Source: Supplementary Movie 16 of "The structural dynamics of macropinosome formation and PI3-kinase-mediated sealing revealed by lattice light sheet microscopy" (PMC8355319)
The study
The authors film living macrophages in 3D to follow plasma membrane ruffling and the uptake of fluid into large vesicles (macropinosomes), and compare several macrophage types.

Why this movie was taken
To view the cell surface of the RAW 264.7 macrophage-like mouse line under the same imaging conditions as the other macrophages. No drug or stimulus is stated. Both panels show the same volume in a tilted view inside a wireframe box. Left: blue isosurface, a solid surface drawn at one intensity threshold. Right: green volumetric intensity, presumably Mem-mNG (mNeonGreen targeted to the plasma membrane). The text also mentions Lifeact-mScarlet in these cells, but no second colour is seen in the frames supplied. The printed clock (min:s) runs from 00:00 to 06:36, about 4 s per frame. No scale is given.

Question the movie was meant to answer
What shapes does the surface membrane of these cells take, and how do they change over time?

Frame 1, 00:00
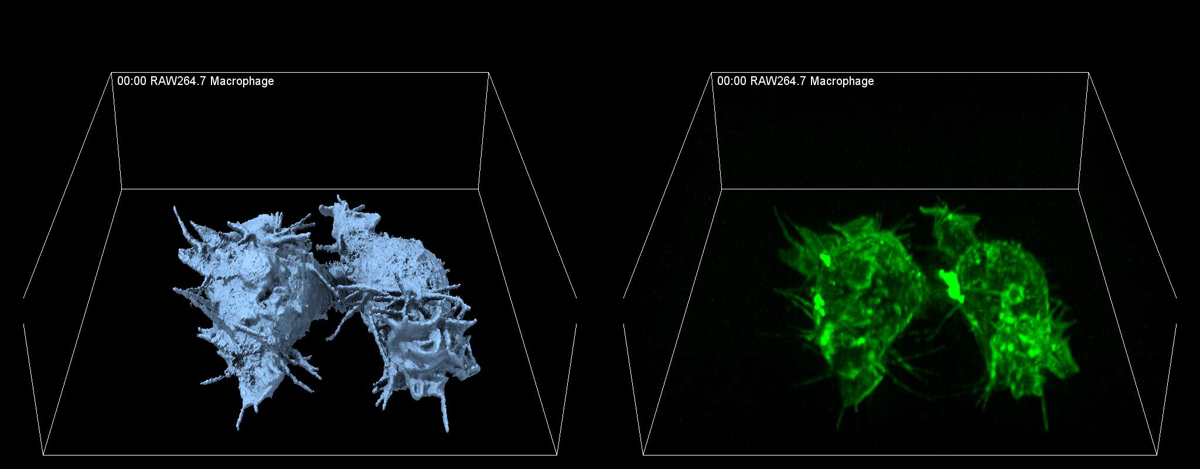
Two RAW 264.7 macrophages are caught with their surfaces already extended into spikes and sheets, as expected of cells that continually sample their surroundings. In macrophages generally, actin polymerising beneath the plasma membrane drives this: parallel bundles push out filopodia, while Arp2/3-branched networks, promoted by Rac and PI3-kinase signalling, raise sheet-like ruffles. Some ruffles curl or fold into cups, whose closure traps fluid in a macropinosome; others simply collapse back. The membrane marker, presumably Mem-mNG, reports the shape of this surface but not the actin beneath it, and the movie asks which shapes form and how long they last with no stated stimulus.

The two cells distribute their protrusions differently. One bristles with filopodia around its margin, some joined at their bases by webs of membrane, but it also has small sheets at its upper margin, at one corner and at a folded, pointed tip, and a rounded mound on its upper surface. Its neighbour is more polarised: its body is fairly smooth, but one end carries tall, curved ruffles that enclose hollows, with long filopodia lying behind them. These hollows could be open macropinocytic cups or just spaces between folds; a single frame cannot show closure. Bright membrane patches and small rings in the intensity view may be stacked folds or internal vesicles. The pitting on the cell bodies probably comes from thresholding weak signal, so I would not read it as endocytic pits.

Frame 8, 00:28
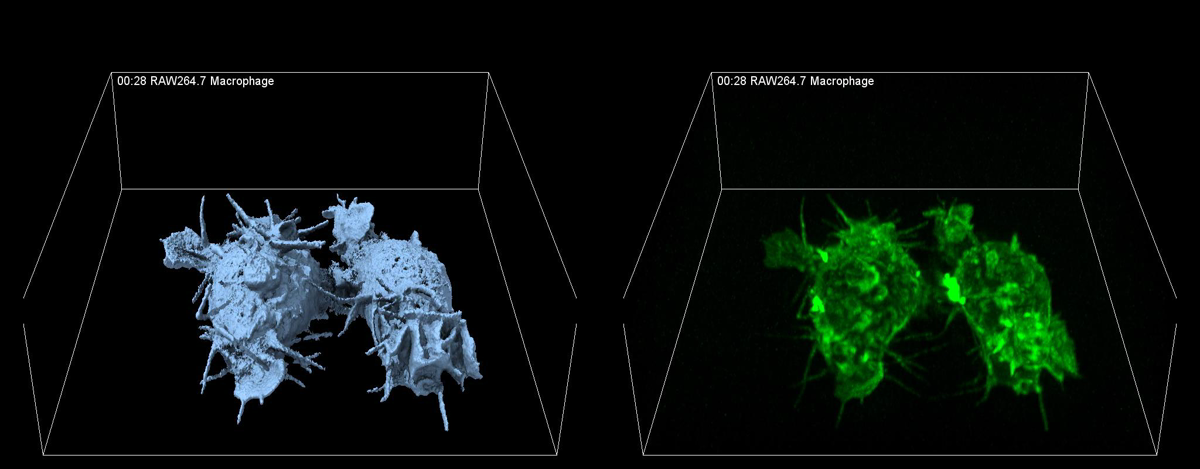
Both macrophages remodel their edges within seconds while their bodies stay put, so protrusion here is local rather than part of migration. The spiky cell pushes a broad lobe out from one corner by 00:16, and its opposite tip spreads from a point into a rounded sheet. The lobe's weak membrane signal suggests that it is thin, probably driven by branched actin. This cell is therefore building sheets at several places among its filopodia.

Its filopodia also move as rods: one long filopodium swings steadily through a wide arc about its base, probably driven by actin flow or myosin in the cortex. Among the spikes of its upper margin, a small cup opens from about 00:20 and is still open at 00:28.

The neighbour's curved ruffles become a ribbed sheet, with membrane stretched between upright struts. This resembles the "tent-pole" ruffles described on activated RAW macrophages, where filopodia embedded in the ruffle raise the membrane between them (PMC8375126). Neither cell shows clear cup closure yet.

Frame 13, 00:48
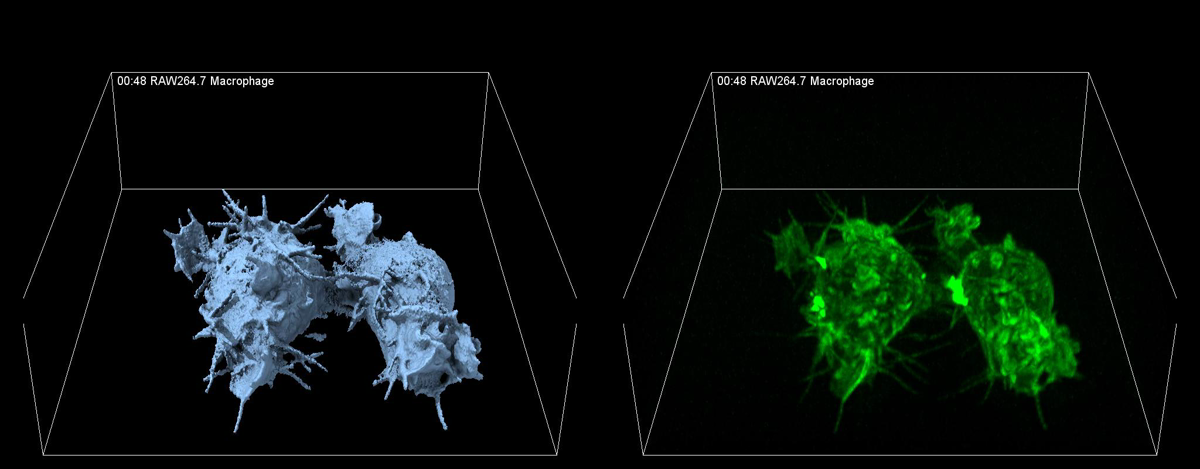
The neighbour's tent-pole ruffle folds down: within about 8 s of 00:28 its upright struts lean together and the veil between them crumples, leaving a compact, curled fold on the cell body by 00:48, while the ruffle's back edge still stands as a straight ridge. In tent-pole macropinocytosis, struts twisting together as the veil collapses are thought to close the ruffle around fluid (PMC8375126). This collapse fits that, but a failed ruffle falling back would look similar, and no newly sealed vesicle can be followed inward.

The spiky cell's sheets retreat too. Its corner lobe shrinks between its spikes into a ragged star, probably because branched actin disassembles faster than the stiffer bundles, while the sheet at its opposite tip narrows and folds, its edge brightening as membrane stacks or turns edge-on. The small cup at the upper margin narrows after 00:36, by closing or flattening.

On its upper surface, the rounded mound present from the start turns from rough to smooth and steep-sided by 00:40 without becoming much wider, and by 00:48 a fine point is drawn out from its edge. It could be a bleb, pushed out by pressure where cortex detaches, a rounded ruffle, or the surface bulging over a large vesicle.

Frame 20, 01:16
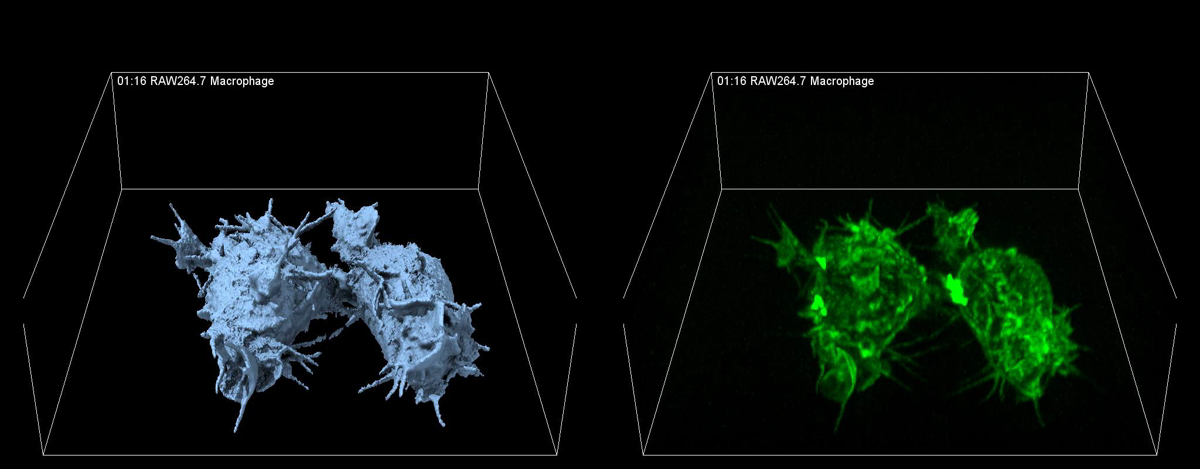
The spiky cell rebuilds the sheet at its far tip into an open cup. The folded sheet gains a second wall by about 00:56, and the two separate and curve around a hollow that widens through 01:16, with membrane signal concentrated along both walls. Branched actin probably drives them upward. This is the clearest macropinocytic-cup candidate so far, but its mouth remains open, so fluid uptake is not shown.

The smooth mound shrinks after 00:56, still drawn out into a point, and by 01:08 it has broken into ridges that end in a small web beside a filopodium. A point and ridges suggest an actin-supported ruffle more than a bleb pulled in by its regrowing cortex, though neither is proven. The corner lobe keeps thinning, leaving a small web with long filopodia.

The neighbour's collapsed ruffle does not simply sink away. Its surviving back edge stays raised and by 01:16 stands as a long, narrow sheet across the body, while small ridges appear on the smooth surface behind it. Collapse and renewed ruffling therefore share a site. Filopodia crossing the gap between the cells are repositioned, but overlap in this view does not establish contact.

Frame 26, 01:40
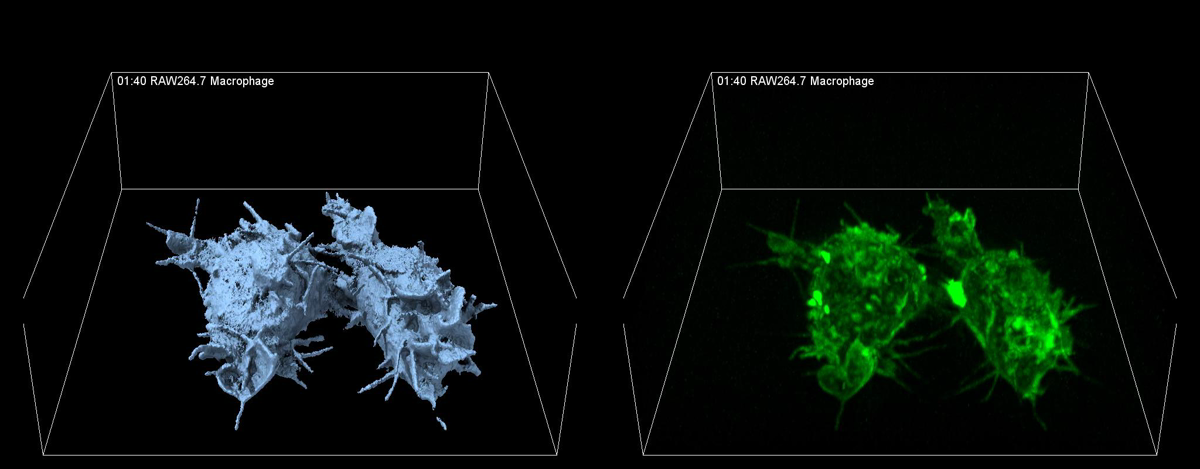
The neighbour is now the more active ruffler: its isolated ridge becomes part of a group of sheets. The long, narrow sheet lifts into a shelf over a deepening hollow by about 01:28, then curves, while more walls rise beside it and along the outer margin through 01:40. Branched actin is probably spreading from the site of the earlier collapse, perhaps through local Rac and PI3-kinase activity that was never switched off. Neighbouring walls now frame several hollows, a geometry that could trap fluid if they fused, but all still look open.

The spiky cell's cup becomes shorter and rounder, with brighter membrane at its rim by 01:40, and ridges gather behind it. That could be early constriction or partial folding; the cup has not visibly sealed.

One of this cell's filopodia, which overlapped the neighbour's knob-like projection at 01:16, swings away and is clear of it by 01:28, so any contact was brief.

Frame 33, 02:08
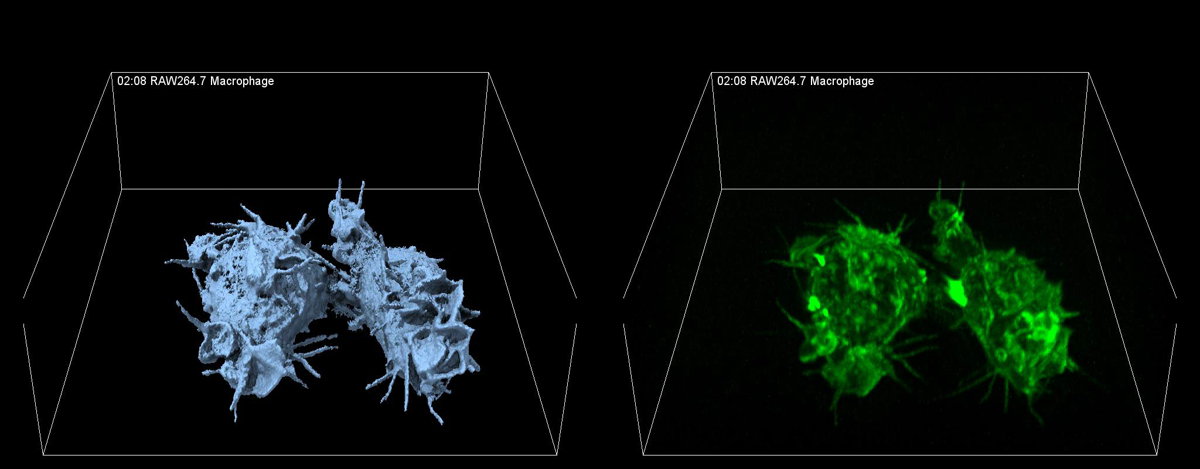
The spiky macrophage turns over its cups within about 20 s, making one as it loses another. At its far tip, a small round pocket beside the main sheet narrows from an open ring at 01:52 to a tiny-mouthed knob by 02:00, then a nub by 02:08. This could be constriction toward sealing or simple collapse, since no vesicle is seen moving inward. The adjoining sheet folds into a ridged tent. Meanwhile, a small flap next to it broadens and curls into a rounded cup by 02:00, probably as branched actin extends and bends its rim.

The corner lobe is pulled in between 01:52 and 02:00, its stalk shortening until the web folds against the body. On the upper surface, the subsided bump rises again as an elongated ridge, beside a slit-like hollow bordered by strut-like edges. That shape favours a ruffle over a bleb.

The neighbour's walls rearrange into sharper, adjoining open compartments with spiked corners, consistent with tent-pole support. Its knob extends two filopodia.

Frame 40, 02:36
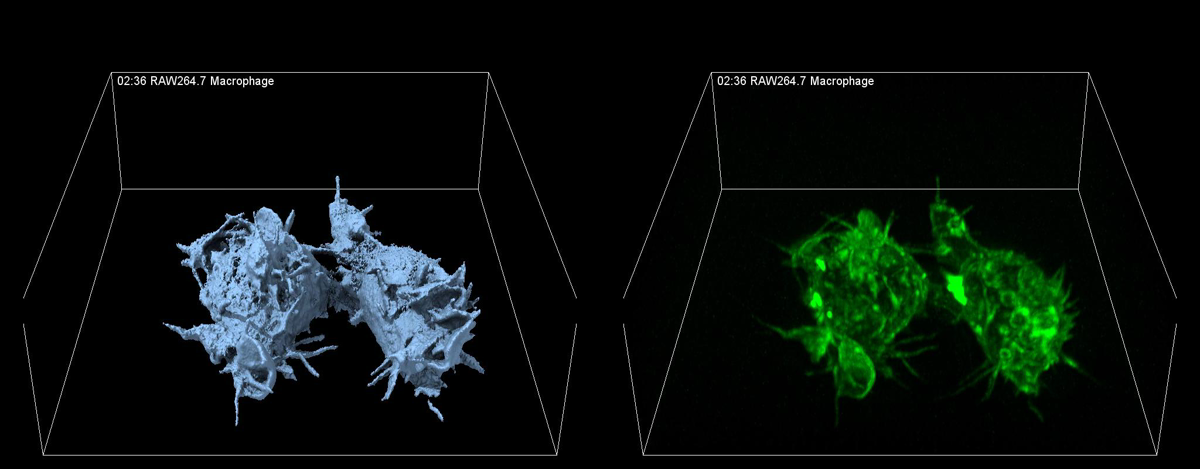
The spiky macrophage turns its folded far-tip sheet back into a cup, showing that ruffle collapse here can be quickly reversed. The ridged tent opens into a shallow dish by 02:16, and by 02:28 its margin forms a nearly continuous oval lip with strong membrane signal. Branched actin probably pushes this lip outward. By 02:36 the cup is narrower and more elongated, perhaps through rim constriction or tilting, but a hollow still shows, so it has not demonstrably sealed. The small cup beside it is replaced by a tapering spike with a webbed base, and a rounded flap rises on the upper margin after 02:24.

The neighbour's open compartments flatten and narrow: adjoining walls align into ribbed shelves by about 02:28, leaving slit-like hollows. One small membrane ring near its lower margin can be picked out in nearly every frame from 02:08 to 02:36, hardly changing size or place while the walls around it move, so it is probably an internal vesicle. Two larger rings beside the shelves at 02:36 could be newly formed macropinosomes or hollows seen from above.

Long filopodia briefly lie across the gap and the neighbour's surface, then shorten or swing away; any contact or probing is unproven.

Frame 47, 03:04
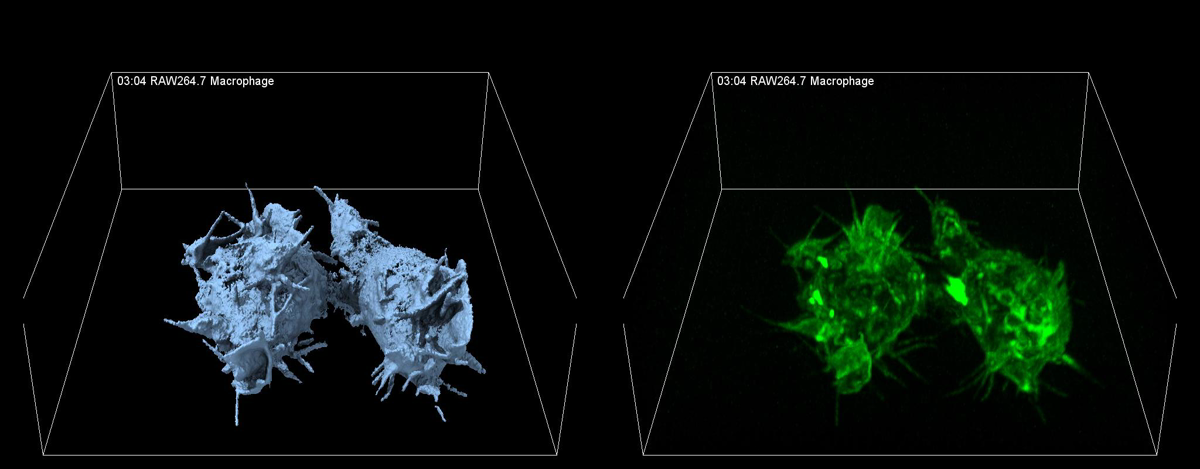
The spiky macrophage reopens its far-tip cup rather than sealing it, so the narrowing at 02:36 now looks like tilting or folding, not the start of closure. The walls draw apart from 02:44, and by 02:48 the cup is a wide bowl. It then stays open, its rim turning angular and pointed by 03:04. Continued branched-actin growth at the lip probably holds it open, with stiffer struts perhaps forming the corners.

On its upper surface, the slit's strut-like edges briefly meet in an arch, then fold down by about 02:56. Beside them, a ridge rises into a broad, spike-edged sheet. Radiating membrane ribs by 03:04 support the tent-pole reading.

The neighbour's ribbed shelves consolidate after 02:48: its outer wall becomes smoother and less spiky, curving around one deep hollow by 03:00. Walls may have joined, but the hollow is still open. Two of the membrane rings seen at 02:36 last through 03:04. One lies under body surface that shows no mouth above it, as expected of an internal vesicle and probably a macropinosome. The other, with a brighter cap, sits at the edge of the deep hollow and could be its rim. Neither was seen to form.

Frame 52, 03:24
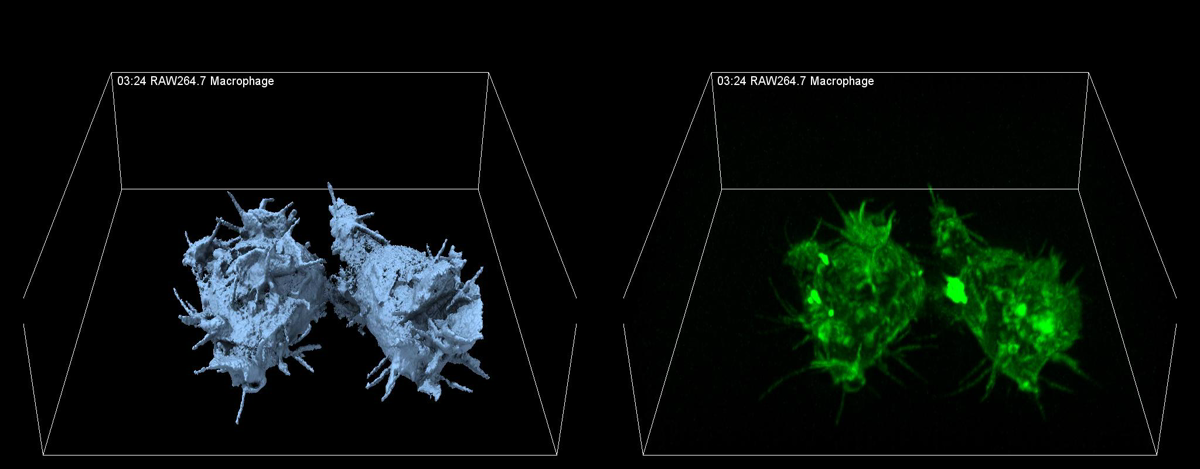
The spiky macrophage loses its far-tip cup without visibly sealing it, a third turn in a cycle of folding and reopening. The bowl stays open through 03:12, then its walls shrink and fold within about 12 s, leaving a spiky tip with a small loop of membrane by 03:24. Branched actin in the walls probably disassembled while stiffer bundles survived. The loop could be a remnant of the rim or a curled filopodium, and no vesicle can be followed inward.

As that cup falls, the same cell's upper-margin sheet spreads into a shallow, spike-edged crown, its membrane ribs fanning out in the tent-pole manner, and an arched ridge rises across the upper surface by 03:20.

The neighbour keeps its deep hollow open under the long shelf, which spans the whole interval, while the smaller compartment above it narrows and flattens, leaving upright filopodia. The bright-capped ring at the hollow's edge loses its dark centre after 03:12 and is a compact bright spot by 03:24; a shrinking vesicle or a folding rim would both do this. The other ring stays distinct beneath closed surface throughout, which strengthens the case that it is an internal vesicle.

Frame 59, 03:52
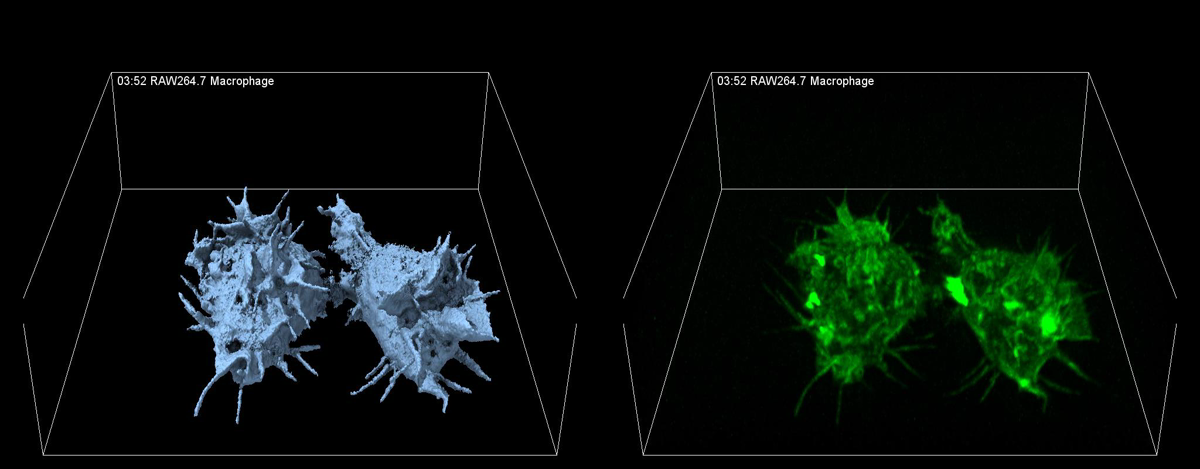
The neighbour reopens its ruffled region instead of sealing it. Its long shelf still overhangs a narrow slit through 03:36. The shelf's edge then folds back, and by 03:52 a broad hollow lies exposed, while a spiked wall stands taller behind it from about 03:44. Branched actin probably extends this wall as the older shelf's support is lost. The deep hollow therefore looks like a space between shifting ruffles, not a cup advancing toward closure. A small membrane ring near its lower margin keeps its size from 03:24 to 03:52 and is probably an internal vesicle, though its origin is not visible.

The spiky macrophage converts its rounded ridges into struts: the arched ridge on its upper surface sharpens into upright spikes with membrane webbed between their bases by 03:44, and its upper-margin crown narrows into a spiked web. At its far tip, where only a small pocket remains, a short spike lengthens about fourfold into a filopodium and from 03:40 swings toward another filopodium nearby, bending as it goes. Bundled actin therefore both persists and grows where veils retreat; cortical actin flow could drive the swing.

The neighbour's knob meanwhile shortens its long terminal filopodium, mostly between 03:32 and 03:44.

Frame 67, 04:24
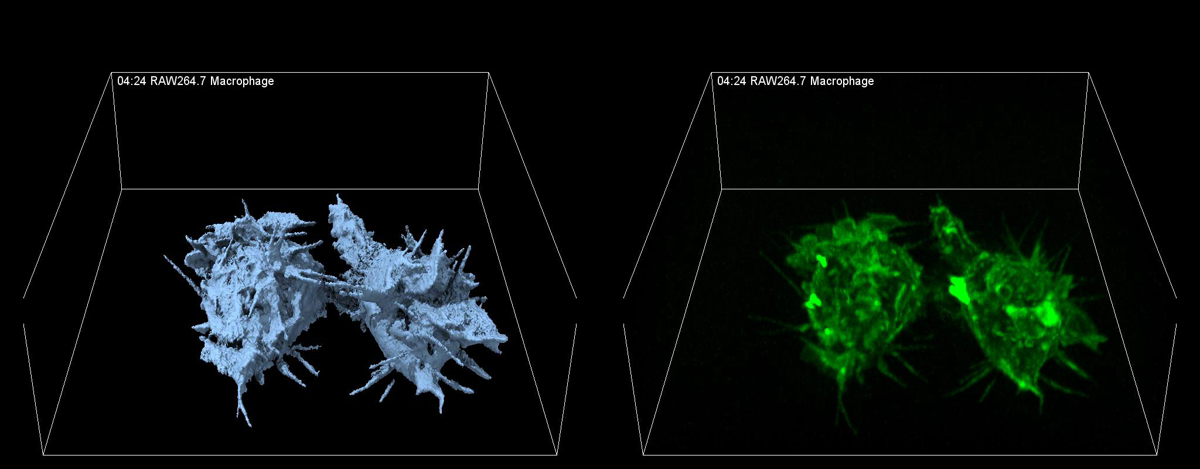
The spiky macrophage swaps protrusion types within seconds, so the spikes left at 03:52 were not an end state. At its upper margin, the spiked web fills out into a rounded flap by about 04:04 and a broad shelf by 04:24, probably because branched actin rebuilds a veil around or beside surviving bundles. At its far tip, the swinging filopodium reaches its neighbour and the two shafts lie together by 04:08, then their tips part into a fork by 04:20: they zip side by side rather than one being lost. The pocket there stretches into a slit beneath a spreading shelf, opening rather than sealing.

The same cell lengthens filopodia from its upper ridge toward the neighbour, one growing steadily from about 04:04. Meanwhile the neighbour pushes a pointed flap into the gap, and the two overlap by 04:24. This could be mutual probing, but touching is unproven and the timing may be coincidental.

The neighbour's exposed hollow is covered by folding sheets by about 04:04. Beside it, a dark-centred membrane ring appears at 03:56 beneath surface that shows no mouth, then blurs and widens by 04:24. A macropinosome formed as these sheets folded over would fit, but the closure itself is not resolved.

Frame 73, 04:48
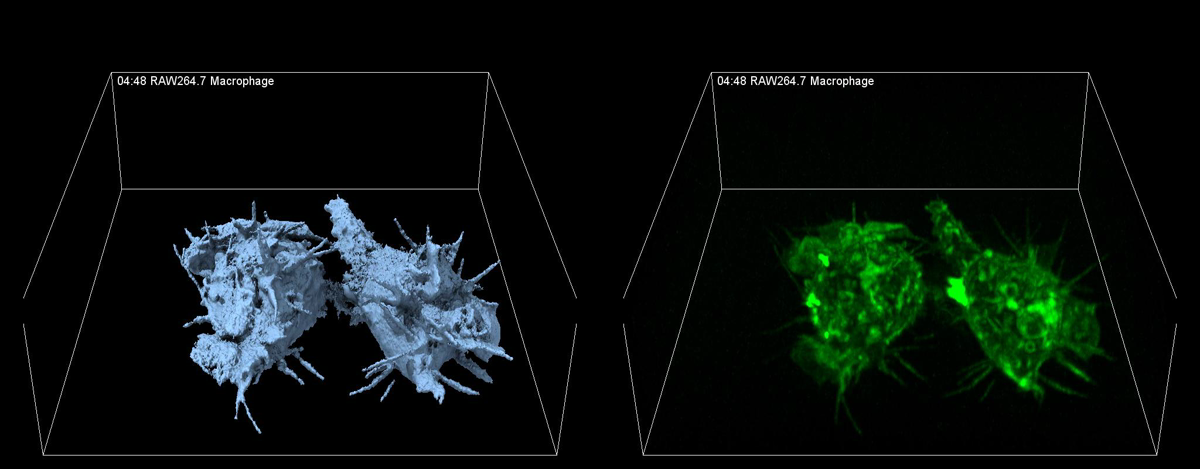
The spiky macrophage shifts its reach within the gap, so the overlap at 04:24 did not develop into a stable bridge. Its longest filopodia still cross to the neighbour's body at 04:40. By 04:44 the remaining ones converge beside a small looped fold and point instead toward the neighbour's knob, which one nearly reaches in this view at 04:48. Tip disassembly and cortical actin flow could together shorten and redirect them. The neighbour's pointed flap recedes from the gap from about 04:36; whether the two changes are linked is unknown.

The same cell extends its upper-margin shelf into a longer, thin sheet bearing spikes, while a rounded flap enlarges at the adjacent corner. Its far-tip shelf thickens into a curled lobe and the slit beneath narrows by 04:48, but sealing is not shown. The two zipped filopodia there separate down to a shared base by 04:40.

The neighbour's outer ribbed sheets curve into an open pocket by 04:48. Closer to the body's centre, a round, dark-centred membrane ring, about a quarter of the body's width, sharpens from 04:32. Sheets and rods cross above it but no open mouth shows there, so a large internal vesicle, probably a macropinosome, fits better than a cup seen from above.

